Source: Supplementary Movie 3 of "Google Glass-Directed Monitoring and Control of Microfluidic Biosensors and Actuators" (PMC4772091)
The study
The authors build hardware and software that send sensor readings, microscope images and videos from liver- and heart-on-a-chip devices to Google Glass, and let the wearer operate valves remotely.

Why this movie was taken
It is a drug test on the heart-on-a-chip. Cardiomyocytes from 2-day-old Sprague-Dawley rats were seeded on a gelatin methacryloyl (GelMA) hydrogel containing carbon nanotubes and placed in a perfused bioreactor. They were filmed in the incubator at 37 °C after treatment with the anti-cancer drug doxorubicin (DOX; 50 µM for 1 h). A mini-microscope made from a webcam with its lens inverted, fitted under the chamber, took the video; no fluorescent marker is described. There is one panel: a screen recording of the transmitted video, with a black border, navigation icons at the right and a "Recordable.mobi" watermark, none of which are part of the sample. The individual dark spots are not identified. No clock or scale bar is shown; frame interval and scale are not stated, and many frames are repeats.

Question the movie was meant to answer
Do the cardiomyocytes beat after doxorubicin treatment, and if so, with what rate and pattern?

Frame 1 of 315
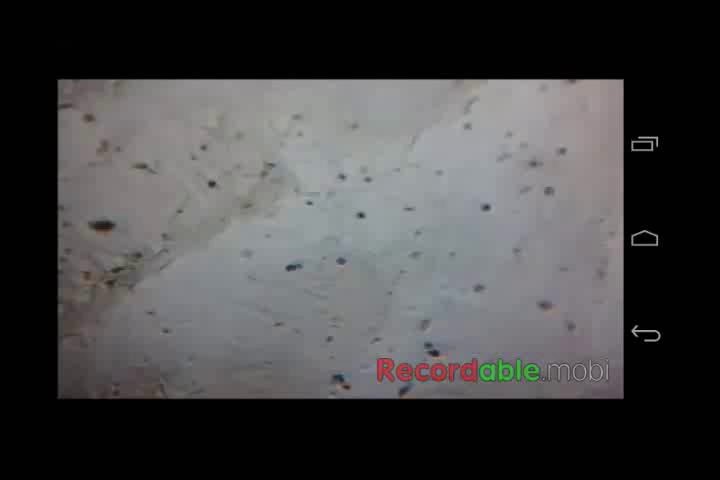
Neonatal rat cardiomyocytes form a contractile sheet on this GelMA hydrogel, and the experiment asks whether the sheet still beats, and how regularly, after an hour in doxorubicin. In such cultures generally, some cells depolarise spontaneously and gap junctions pass the action potential to their neighbours. Calcium entering through L-type channels then triggers release from the sarcoplasmic reticulum, the sarcomeres shorten, and calcium reuptake relaxes them. The soft gel yields with each twitch, while carbon nanotubes are known to improve electrical coupling between cells. Doxorubicin poisons topoisomerase II, promotes oxidative stress in mitochondria and disturbs calcium handling, so it could slow, desynchronise or stop the beat.

At this moment the contractile state cannot be known, because one frame cannot separate a resting sheet from a contracting one. The culture is unlabelled, and thin, spread cells give little contrast, so individual myocytes and their striations are not resolved. An oblique border, probably a fold or edge in the gel or cell layer, separates a rougher area from a smoother one. The scattered dark spots could be rounded or dead cells, debris or nanotube clumps, so they do not demonstrate drug toxicity. Any attached to the layer could serve as markers: beating should displace them briefly and return them, repeatedly.

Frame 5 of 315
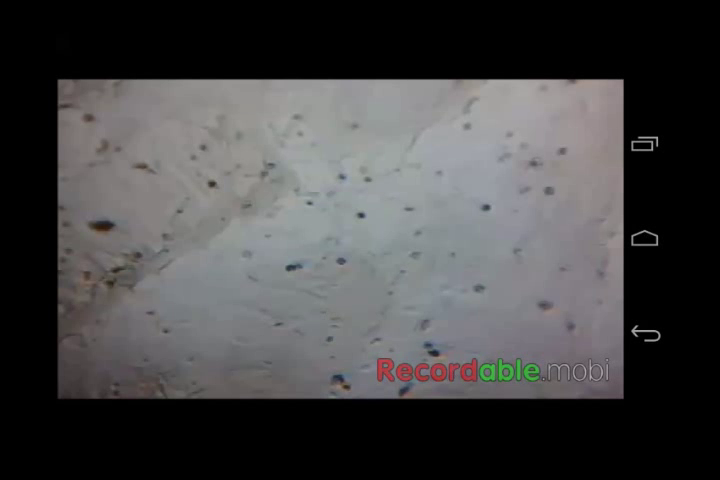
The cardiomyocyte sheet shows no contraction over this short interval. The dark spots and the oblique border hold their positions relative to one another, whereas a twitch pulling on the gel should shift attached spots toward the shortening cells and then let them spring back. Some spots and fine lines in the layer look crisper, but they do so in place and across the field, which fits the video stream resolving more detail rather than cells changing shape.

This stillness does not yet show that doxorubicin has stopped the beat. Spontaneously active myocytes are mechanically quiet between action potentials, while calcium is held in the sarcoplasmic reticulum, and these few frames, some of them probably repeats, may fall within one such pause. Silenced pacemaking, failed calcium release or contractions too weak to move the gel visibly would look the same. A longer stretch is needed to separate a resting sheet from an arrested one.

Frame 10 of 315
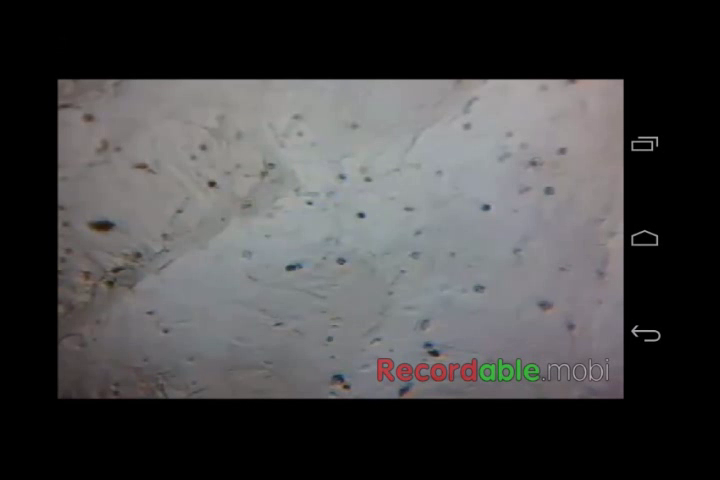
The cardiomyocyte sheet remains mechanically quiet, with no twitch visible over this interval. The dark spots in the smoother area keep their spacing, and the oblique border keeps its outline, so no shortening large enough to move the layer visibly is pulling on it. Fine lines among the cells look slightly clearer, but they stay in place beside spots that do not move, which fits changing stream quality better than sarcomere shortening.

The absence of slow drift adds something: the sheet is not visibly tightening into a sustained contracture, as calcium-overloaded myocytes can do, or peeling from the gel. It could therefore be resting between beats, or be electrically or mechanically silent after doxorubicin. With an unknown frame interval and probable repeats, this stillness gives neither a beat rate nor evidence of arrest.

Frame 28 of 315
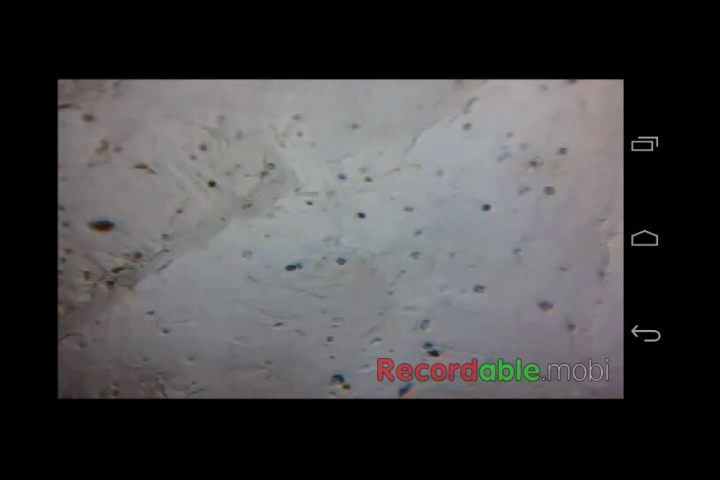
The cardiomyocyte sheet still shows no resolvable twitch: the spots across the smoother area and the oblique border return to the same positions, even between widely separated cells. In the smoother area, pale texture appears beside some spots and nearby fine lines soften. A thin cell that shortens and thickens can bend light differently without moving its neighbours, so very weak local contraction is possible, but with fixed spots and no repeated cycle, video compression is the likelier cause.

What the longer interval adds is that the layer has kept its resting shape, with no lasting shortening or visible detachment. It adds less about rhythm, because the stream holds nearly identical images and then updates. Neonatal rat myocytes elsewhere often beat about one to a few times per second, each twitch lasting a fraction of a second, so a beat could begin and relax between updates. Doxorubicin-induced arrest therefore remains unproven.

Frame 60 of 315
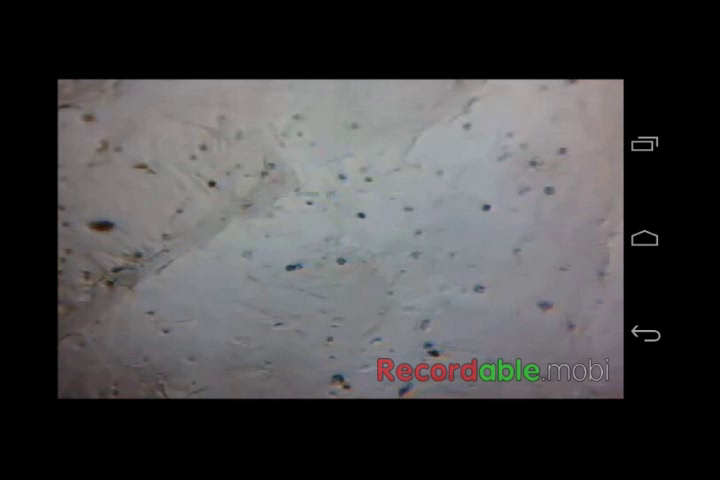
The cardiomyocyte sheet still shows no beat that can be resolved. Spots on both sides of the oblique border keep their spacing, and the border itself, where shading and fine lines vary most, shows no displacement that builds and then relaxes. A coordinated twitch should tug this edge and the attached spots together, so the sampled images give no sign of strong, synchronous shortening across the layer. Curved lines within the smoother area look sharper again, but their neighbours do not move, so this is more likely image refresh than cell shortening.

The continued quiet makes a vigorous, frequent beat somewhat less likely, though repeated images could still hide brief twitches. If the sheet is truly silent, doxorubicin might have impaired excitation, calcium release or force production. Motion alone cannot distinguish these, and without an untreated comparison the drug cannot be assigned as the cause.

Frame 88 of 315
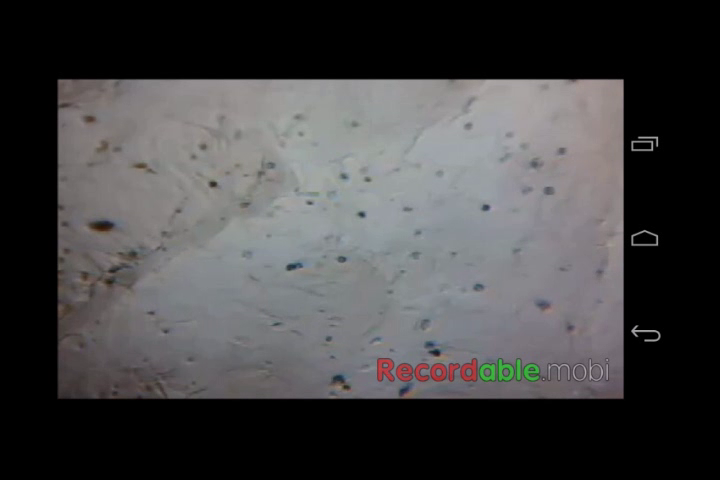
The cardiomyocyte layer now shows the first deformation that looks like contraction. Dark spots clustered along the border in the rougher area have moved away from the smoother area, while the large dark body nearby barely moves, and a dark line on the border has almost disappeared. The displacement is greatest beside the border, but about half the spots in the smoother area also move, in differing directions: some near its outer side shift inward and others outward. The layer was unchanged for most of this interval, so the change came at its end, within a single image update.

Drift of the whole chip would move every marker alike, so uneven movement suggests that myocytes are shortening and pulling on the soft gel, perhaps flattening or tilting a fold at the border. Such shortening would need calcium release and working sarcomeres, making complete arrest after doxorubicin less likely. A focus change could still contribute. The return to the resting shape is not seen, so this could be a twitch or a lasting displacement, and one event gives no rate.

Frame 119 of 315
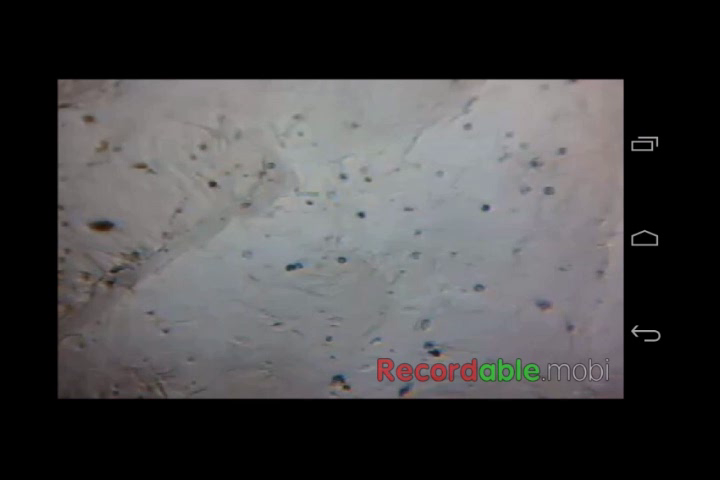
The cardiomyocyte sheet begins to relax from its first deformation. For most of the interval the layer is held in its deformed shape. Then, shortly before the end, spots beside the border and across the smoother area move back together toward their earlier positions, by about a third of the displacement. The recoil may be a little further along in the border cluster than in the smoother area. The border line is still faint, so the layer is only part of the way back.

A movement that reverses along its own path fits a twitch ending: the sarcoplasmic reticulum pump and sodium-calcium exchanger clear calcium, cross-bridges release and the stretched gel recoils. It fits less well with a lasting slip of the gel edge or a fixed contracture. Calcium is not imaged, so the mechanism is inferred. The long hold before recoil could be sustained shortening or an image held by the stream, so it cannot be read as slow relaxation caused by doxorubicin. One beat caught partway through its return still gives no rate.

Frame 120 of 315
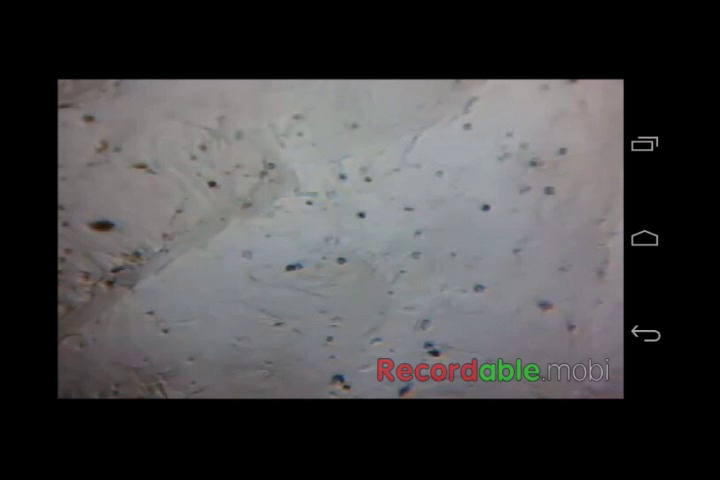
The cardiomyocyte sheet relaxes further in this single step. Spots beside the oblique border and across the smoother area move back together along the path of the first deformation, leaving about a quarter of the original displacement. The short border line begins to darken again as its neighbours return.

Because spots far apart move in concert while the large dark body stays almost still, mechanical recoil explains this better than a redrawn image. It probably reflects falling cytosolic calcium and cross-bridge release, with the soft gel springing back. The sheet therefore seems able to shorten and largely relax after doxorubicin, which argues against fixed contracture. The recoil arrives in separate steps because the stream updates in steps, so the true speed of relaxation cannot be read, nor can any slowing by the drug.

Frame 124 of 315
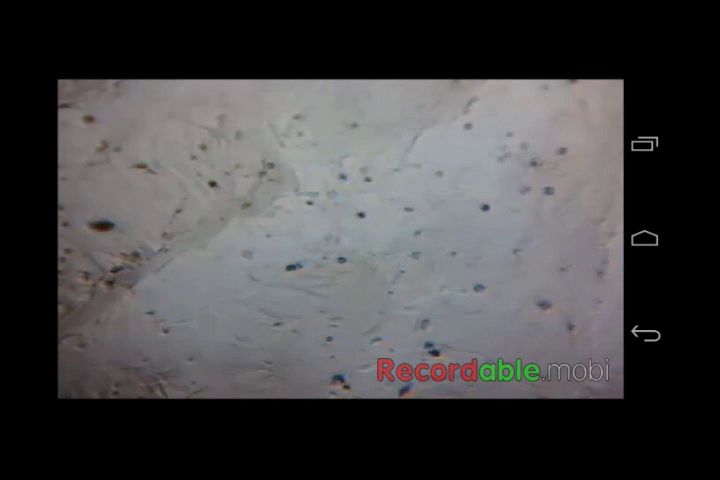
The cardiomyocyte sheet deforms again before it has fully relaxed. Nothing much changes at first. In the last step, nearly all the spots that moved in the first deformation shift the same way once more, on both sides of the oblique border, bringing the layer to a little under half its full displacement. The border line, which had started to darken, stops recovering.

A reversal shared by widely separated spots suggests a small second contraction, or the rise or fall of a larger one caught between stream updates. In heart cells generally, an early beat is often weak, because release channels and the sarcoplasmic reticulum store have had little time to recover. An early afterbeat from disturbed calcium handling is therefore possible after doxorubicin, but that is a guess: the movement is small, occurs once, and no electrical or calcium signal is recorded. It does hint that the spacing between contractions may be uneven.

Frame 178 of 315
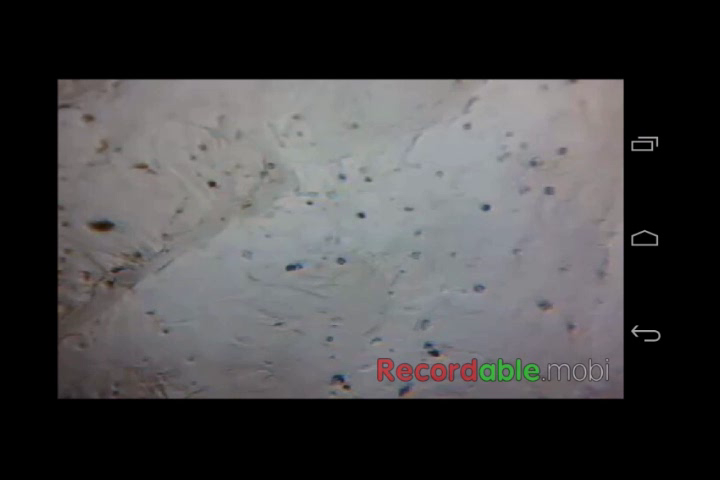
The cardiomyocyte sheet relaxes and then rests. Early in the interval, spots on both sides of the oblique border move back along the contraction path and the short border line darkens nearly to its resting strength. Only about a sixth of the original displacement remains. After that the layer holds still, with later image refreshes leaving the spots in place.

The markers and line return together, so this is recoil of the layer rather than a simple gain in contrast. A full cycle of deformation and near-complete return is now visible, which makes contraction a stronger explanation than a lasting movement of the gel, and speaks against calcium-overload contracture. Some myocytes therefore probably still couple calcium release and reuptake to force after doxorubicin. The long quiet that follows may be a true pause, although brief or weak beats could be lost between updates, so no rate follows from it.

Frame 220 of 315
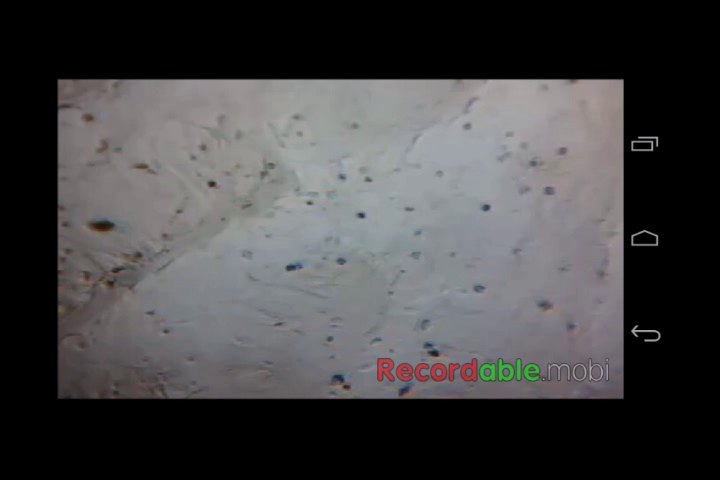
The cardiomyocyte sheet is at rest, with no new twitch. The large dark body in the rougher area, the cluster beside the oblique border and the spots across the smoother area keep nearly the same spacing throughout. The short border line remains dark, as it was before the first deformation, and the last trace of displacement fades to about the level of flicker.

This is the relaxed shape rather than a held contraction, as expected when calcium is low and cross-bridges have released. The quiet lasts far longer than the recoil that preceded it, which suggests a long pause between beats, as if pacemaker firing in these cells were infrequent. Weak beats, or beats lost between stream updates, could still be missed. Without a filmed untreated state at the same temperature, the pause cannot be credited to doxorubicin.

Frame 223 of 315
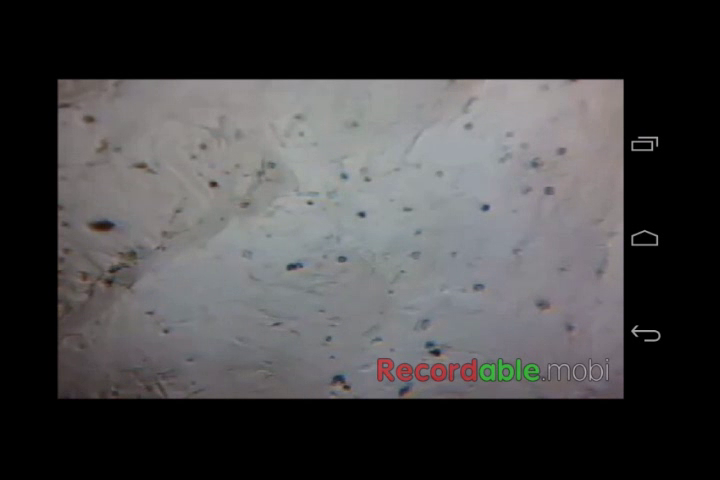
The cardiomyocyte sheet contracts again. From its resting shape, the layer deforms fully within one image update: dark spots clustered along the oblique border move away from the smoother area, the short border line disappears, and the large dark body deeper in the rougher area hardly moves. About half the spots in the smoother area shift as well, in differing directions, some near the outer side moving inward. Drift of the whole chip or a stream refresh would not explain such uneven movement.

The same spots move in much the same directions and by as much as in the first large deformation, so probably the same group of myocytes is pulling, or the gel yields in the same way each time. Equal size suggests that force was not failing between these two events. Recurrence after a quiet rest makes contraction much likelier than a one-off disturbance, and suggests that some cells still couple excitation to calcium release and force after doxorubicin. Refocusing could contribute, and two large events are too few for a rate.

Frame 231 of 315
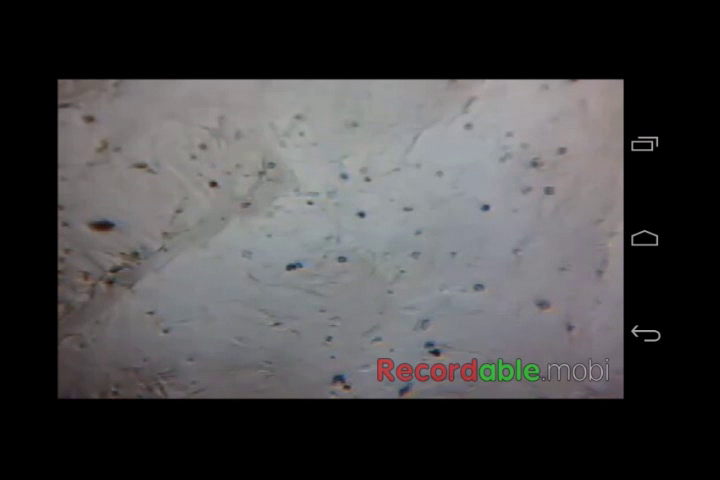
The cardiomyocyte sheet starts to relax at the oblique border while the smoother area is still deformed. Spots clustered along the border have returned nearly halfway to their resting positions, but most displaced spots in the smoother area remain close to full displacement. The short border line is still faint.

The recoil is therefore not simultaneous. Myocytes at the border may have fired first, or may clear calcium and release cross-bridges sooner. Alternatively the gel edge, where displacement is largest, may spring back more readily. Video compression can update one part of the picture before another, so this local lead needs caution, though the border spots move together and along the contraction path. The return so far argues against a sustained contracture, while sparse updates prevent timing the twitch or saying that doxorubicin altered it.

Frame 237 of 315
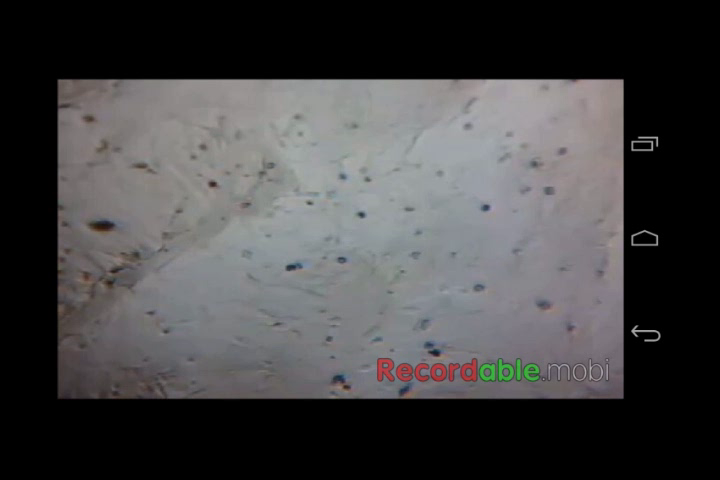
The cardiomyocyte sheet's relaxation now spreads across the layer. Spots throughout the smoother area move back together toward rest, and those along the oblique border return a little further. Overall a little more than half the displacement remains, with the border still ahead of the smoother area. The short border line begins to darken. After this step the spots hold their places while the faint texture is redrawn, probably by the stream.

Shared movement back along the contraction path fits calcium leaving the cytosol, cross-bridges releasing and the gel recoiling. The lead at the border could reflect earlier activation, faster relaxation or a more elastic edge, which motion alone cannot separate. The pause after the step may be a held image, so neither relaxation time nor any slowing by doxorubicin can be read from it.

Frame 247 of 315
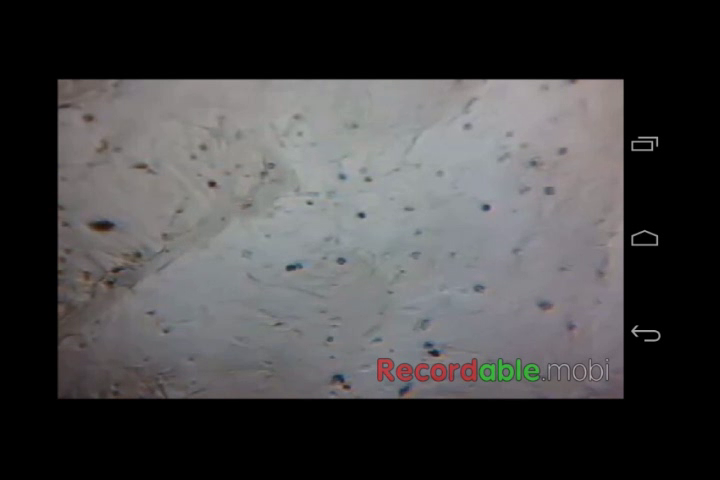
The cardiomyocyte sheet completes most of its relaxation from the second large contraction. Late in the interval, spots along the oblique border and across the smoother area move back together, leaving about a sixth of the displacement, and the short border line darkens to most of its resting strength. The border cluster is almost fully back, while some spots near the smoother area's outer side lag slightly. The large dark body barely moves.

This is clear recoil rather than flicker, since nearly every displaced spot moves in its own return direction. The myocytes are probably lowering cytosolic calcium through the sarcoplasmic reticulum pump and sodium-calcium exchanger, so cross-bridges release and the gel springs back. Relaxation therefore appears preserved after doxorubicin, but the updates are too sparse to time it or to compare it with untreated cells.

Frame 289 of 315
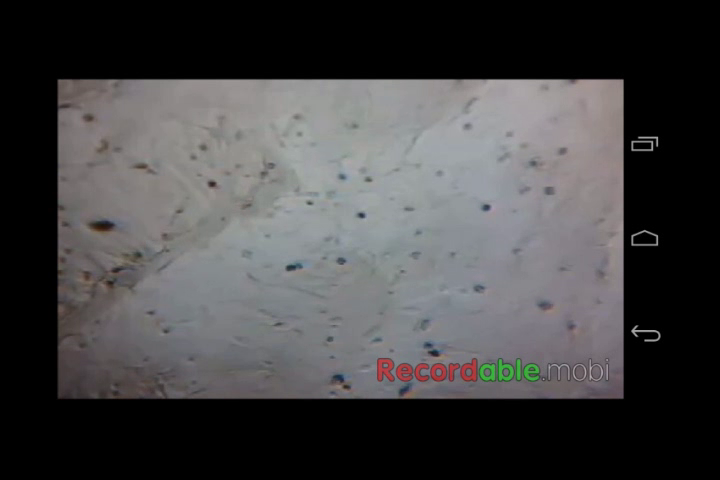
The cardiomyocyte sheet settles into rest after the second large contraction, with no new twitch. Spots in the middle of the smoother area, those along the oblique border and the large dark body in the rougher area keep their spacing, apart from a very slight further drift toward their resting positions. The short border line darkens to close to its resting strength.

This is the quiet phase, in which cytosolic calcium is probably low and cross-bridges released until the next action potential. The slow last part of the return could be passive creep of the soft gel, or the stream refining its image. Large contractions separated by long still stretches suggest infrequent beating after doxorubicin. Sparse stream updates could hide intervening beats, so a slowed rate is a possibility rather than a finding.

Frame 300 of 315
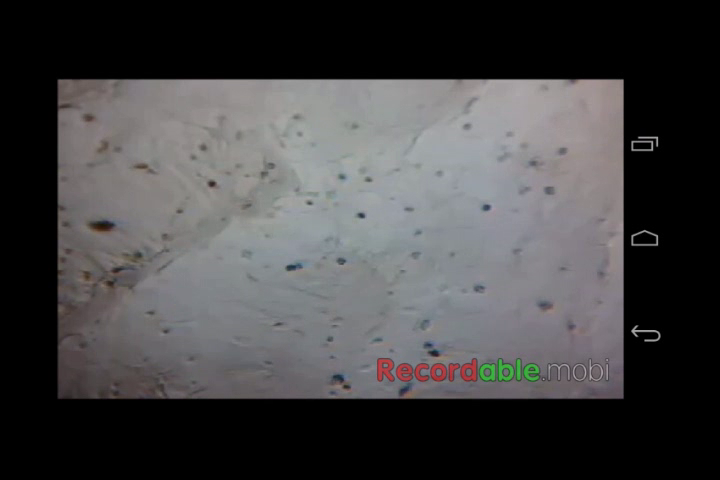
The cardiomyocyte sheet shows no new twitch. Single spots and pairs across the smoother area, the cluster beside the oblique border and the large dark body in the rougher area keep their spacing to within about flicker, and the last trace of displacement from the second large contraction disappears. Late in the interval the border's edge becomes cleaner and fine texture between spots is redrawn, probably by a stream refresh rather than sarcomeres shortening.

The layer is back in the arrangement it had before any contraction, so there is no lasting shift of the gel and no remaining contracture. That fits myocytes resting between action potentials with low cytosolic calcium. A brief beat could still have come and gone unseen, so the stillness sets no firm interval between beats and gives no measure of doxorubicin's effect on rhythm.

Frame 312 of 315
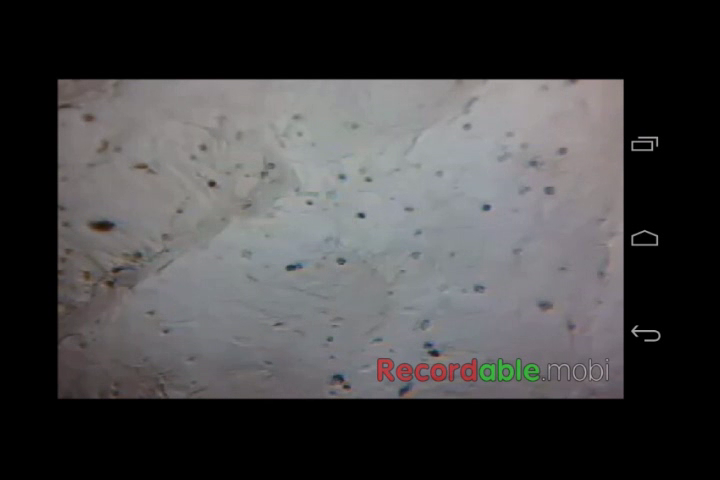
The cardiomyocyte sheet ends this stretch as it began, at rest and with no new twitch. The large dark body in the rougher area, the cluster and short line along the oblique border, and the spots in the smoother area all keep their spacing. Only faint texture and edge contrast change, without carrying these markers along.

With the movie almost over, the case for beating after doxorubicin rests on two large, similar, uneven deformations, each followed back to rest in steps, and a smaller one during the first recovery. They suggest that some myocytes can still raise calcium, produce force and relax. The long quiet stretches make infrequent, perhaps irregular beating plausible, but weak beats or beats lost between stream updates cannot be excluded. The frames give no reliable rate, and without an untreated comparison at the same temperature they cannot show that doxorubicin slowed or disturbed the rhythm.

